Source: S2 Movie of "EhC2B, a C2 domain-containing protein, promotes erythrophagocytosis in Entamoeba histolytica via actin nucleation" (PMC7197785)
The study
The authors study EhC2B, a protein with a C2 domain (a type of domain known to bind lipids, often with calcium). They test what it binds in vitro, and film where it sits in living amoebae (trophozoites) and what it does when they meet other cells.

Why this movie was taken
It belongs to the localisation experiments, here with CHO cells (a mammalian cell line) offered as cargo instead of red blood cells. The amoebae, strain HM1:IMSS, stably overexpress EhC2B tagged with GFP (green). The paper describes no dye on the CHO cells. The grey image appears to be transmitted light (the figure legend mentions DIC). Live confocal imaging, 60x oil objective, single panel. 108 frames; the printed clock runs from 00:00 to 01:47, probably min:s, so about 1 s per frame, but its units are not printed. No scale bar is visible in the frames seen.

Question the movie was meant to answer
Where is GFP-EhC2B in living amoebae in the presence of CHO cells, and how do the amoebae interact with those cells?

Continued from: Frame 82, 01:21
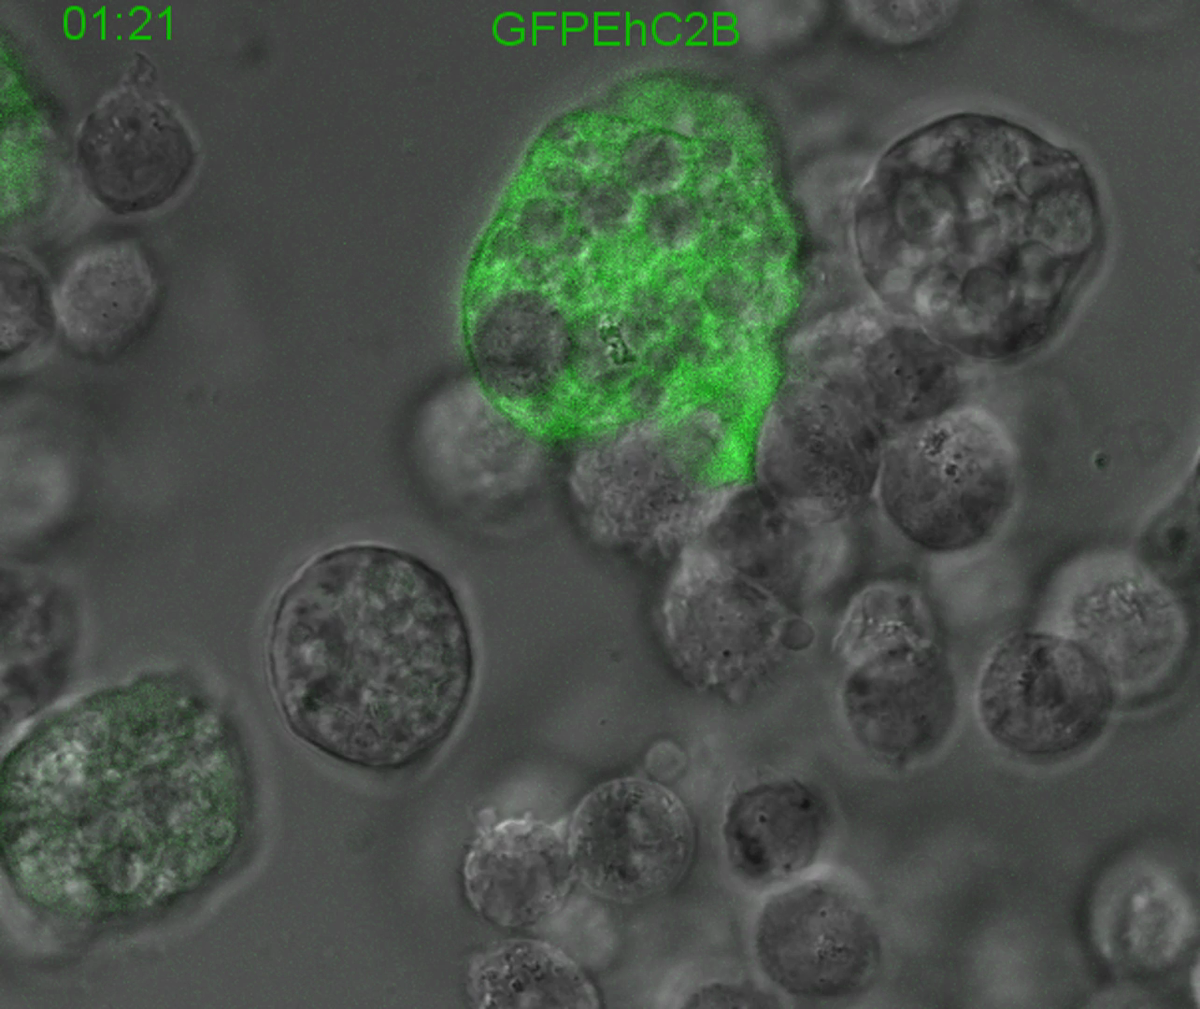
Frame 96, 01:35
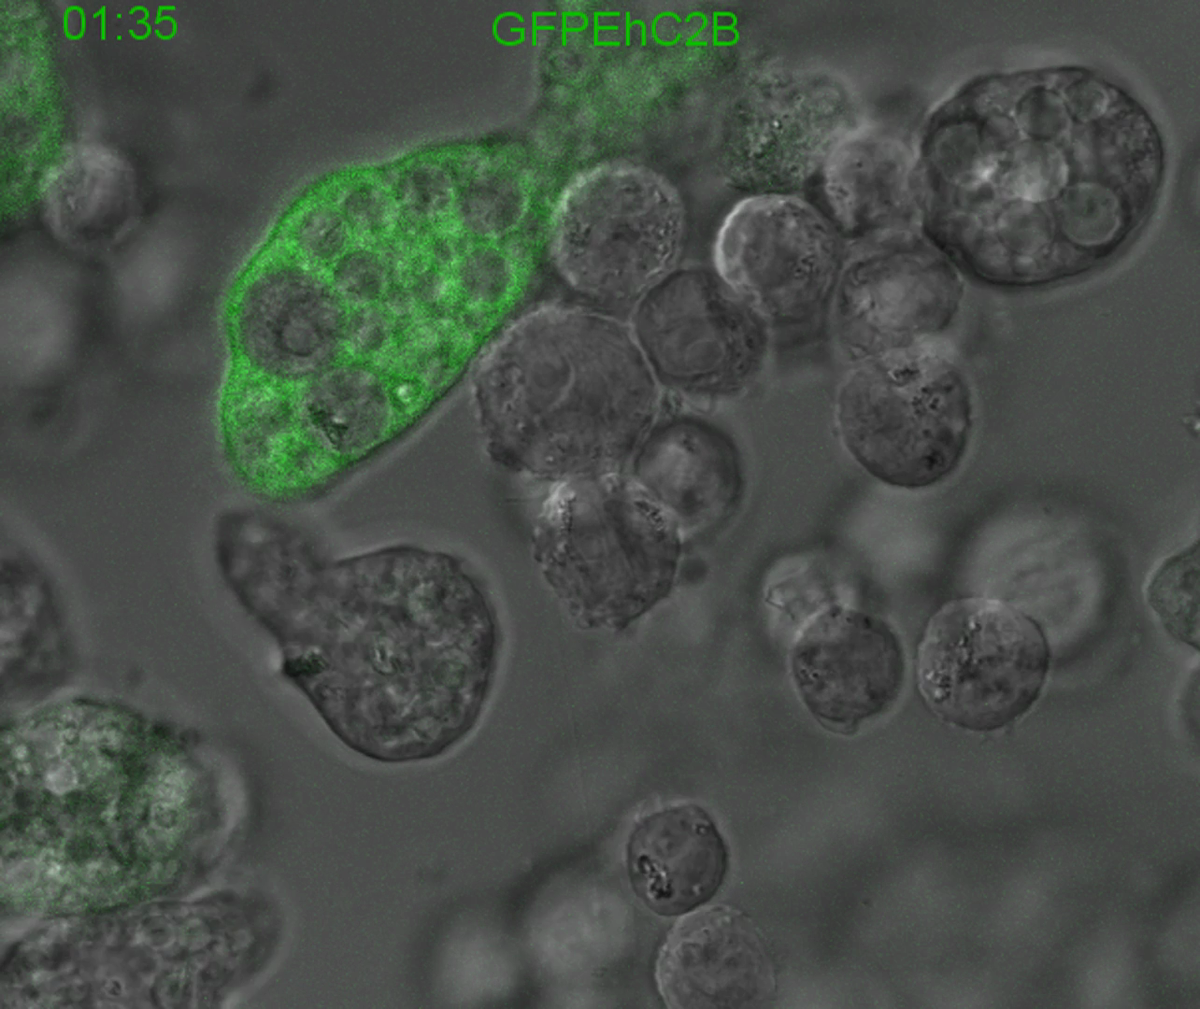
The central trophozoite abandons its bite and crawls off, leaving the prey cell whole. The arm is still beside the large neighbour at 01:23, thins to a spike by 01:26 and is gone by 01:28, when that cell shows a complete outline. The piece I took at 01:21 for a possible fresh bite was therefore probably overlap or a grip that slipped. GFP-EhC2B had already fallen in the arm by 01:23 to the level of the brightest cytoplasm elsewhere, so enrichment fades before contact is lost, though the thinning arm would also dim. The remaining contact edge is smooth and no brighter than the rest of the margin.

Cytoplasm then drives a new front away from the cluster, with lobes competing near 01:30, while a blurred GFP-positive region behind could be the trailing body or another amoeba.

The oval body shows its inner ring again, resembling a karyosome. As this is probably the body that appeared at 00:20, that event may have been the nucleus moving under the cup rather than a meal being sealed in. The other large body holds shifting granules, fitting a vacuole with loose contents; neither has a GFP rim.

The rounded, low-expressing amoeba bursts out a blunt pseudopod from 01:33 without visible enrichment.

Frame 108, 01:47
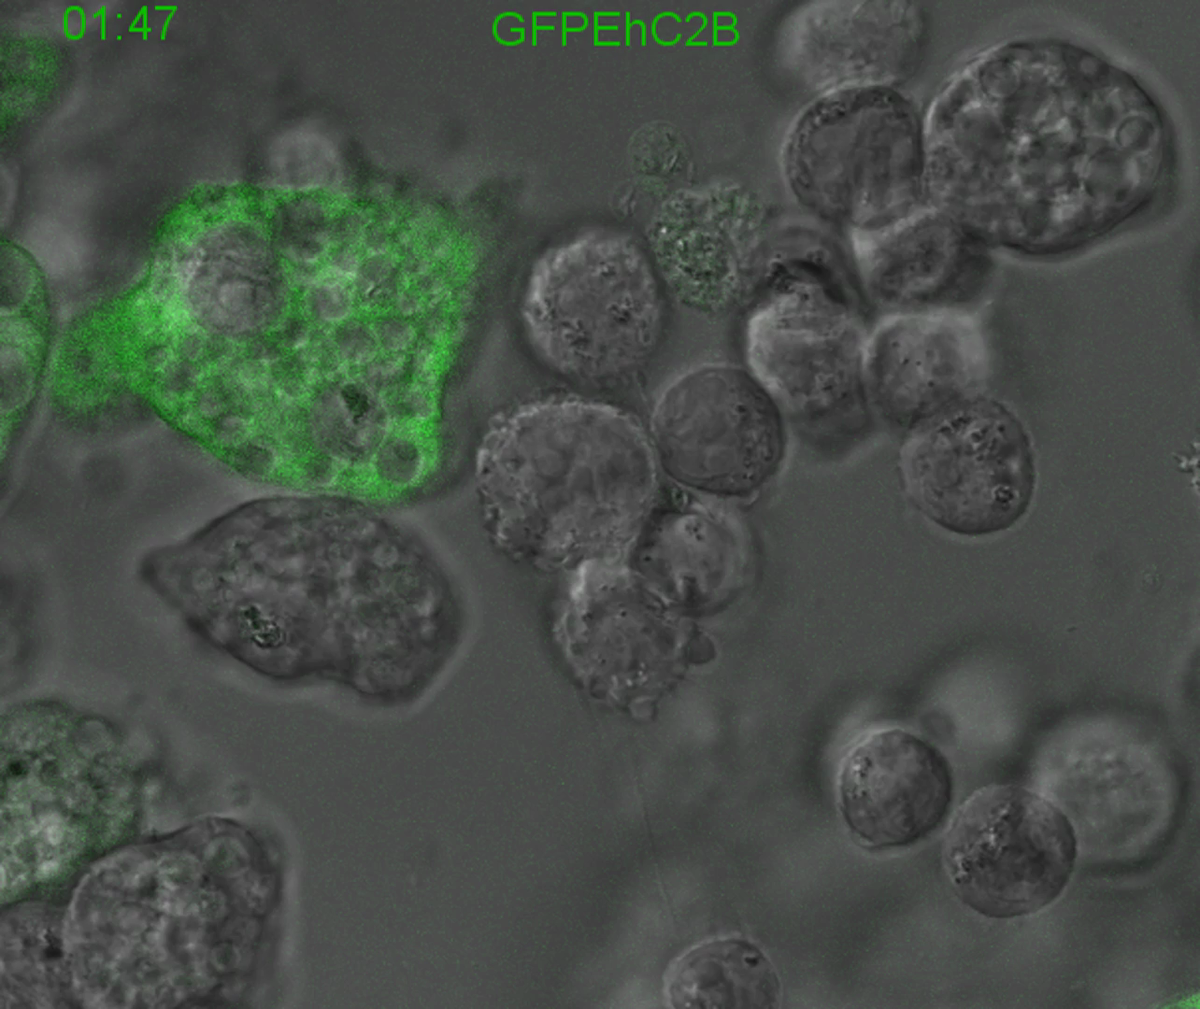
The central trophozoite searches among nearby cells with short-lived lobes, but no new ingestion is proven. Its nucleus-like body is carried into a lobe by 01:37, while a vacuole-free lobe forms at 01:39 and dims as vacuoles fill it. GFP-EhC2B there is about 1.3 times the brightest cytoplasm elsewhere, as much as in the first cup, so this brightness needs no prey. A CHO-like cell touches the flank at 01:43 without a bright patch. Two broad lobes flank that site at 01:45, then give way to a blurred protrusion by 01:47. A cup is possible, but no cell-sized compartment appears.

The blurred GFP-positive region behind tapers into the body and shortens, so it was probably this amoeba's retracting rear. The ringed body, about two-thirds as wide as the CHO-like cell at the flank, is large for an Entamoeba nucleus, but axenic culture enlarges amoebic nuclei (PMC2500184). It has not shrunk since 00:20 and still lacks a GFP rim, so a nucleus is plausible and ingested material not excluded. The GFP spot returns inside the outline of a distant CHO-like cell by 01:37.

Overall, GFP-EhC2B is cytoplasmic and similarly bright in cup arms, uroids and some pseudopods, suggesting transient enrichment that is not exclusive to feeding.

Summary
*Entamoeba histolytica* feeds by gripping a cell and pushing membrane arms around it, a process known to depend on actin; the same motility machinery drives its crawling. The central trophozoite already touches prey at 00:00, raises two GFP-EhC2B-rich arms by 00:02, and apparently closes them by 00:18–00:20 over a narrow strip of a probable CHO cell. A remnant outside favours trogocytosis, although severing was never seen. The oval body that appears at 00:20 is more than twice the strip's area, keeps its size, and is probably the body with an inner ring after 01:05. It may be the nucleus rather than the meal. The strong cup signal fades from 00:22. The amoeba then crawls away while its bright rear stretches, crumples and grips a large CHO-like neighbour, apparently towing it (00:35–01:04), as an adhesive, contractile uroid would. Arms at that rear seem to ring this neighbour at 01:11–01:12, but the ring opens, the arm is gone by 01:28 and the cell stays whole. Until 01:47 the amoeba sends out short-lived lobes without proven ingestion.

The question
Partly answered. GFP-EhC2B fills the cytoplasm and is excluded from vacuoles. Its peaks are about 1.1–1.3 times the brightest cytoplasm elsewhere in the first cup's arms (00:02–00:20), 1.3–1.5 in the second (01:06–01:12), but also 1.3–1.4 in the rear without a cup (00:45–01:04) and 1.3 in a pseudopod (01:39). Pseudopod tips are also the brightest regions in the same study's S1 movie. No large internal body keeps a GFP rim (00:23, 00:39). The amoebae grip, probably bite, tow, push past or release CHO-like cells; many contacts draw neither cup nor bright patch (00:49, 01:43). Enrichment is therefore not caused by touch alone and is not exclusive to feeding. Without a cytosolic reference, membrane recruitment cannot be separated from vacuole-free cytoplasm. Without a prey dye or optical depth, closure, cargo and cell identity remain uncertain.

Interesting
1. The rear stays equally GFP-EhC2B-rich whether smooth or crumpled (00:45–00:59), and becoming a cup adds little (01:04–01:10). EhC2B might join contractile cortex or membrane recycling at the uroid; dense cytoplasm is the main alternative. The pattern is clear, its cause uncertain. Test: co-express cytosolic mCherry for ratio imaging, add membrane and actin markers, and compare a lipid-binding C2 mutant.

2. The cup-wall signal drops by about a quarter in one frame after apparent closure (00:21–00:22). EhC2B could leave as phagosome lipids or calcium change; in other work two AGC kinases leave newly formed trogosomes (PMC5524646). Confidence is low, because the edge blurred in the same frame and the oval body may be the nucleus. Test: fast three-dimensional imaging with dyed CHO cells, a nuclear stain, a phosphatidylserine sensor and a calcium reporter.

3. A dragged rear appears to become a cup, then gives up (01:04–01:28), its GFP-EhC2B fading by 01:23, before the arm lets go. Adhesion and feeding may share one machinery, with prey stiffness or viability deciding the outcome. Confidence is moderate for the failed grip, low for the reason. Test: offer dyed live, killed or stiffened CHO cells, with galactose to block the lectin, and score completed bites.

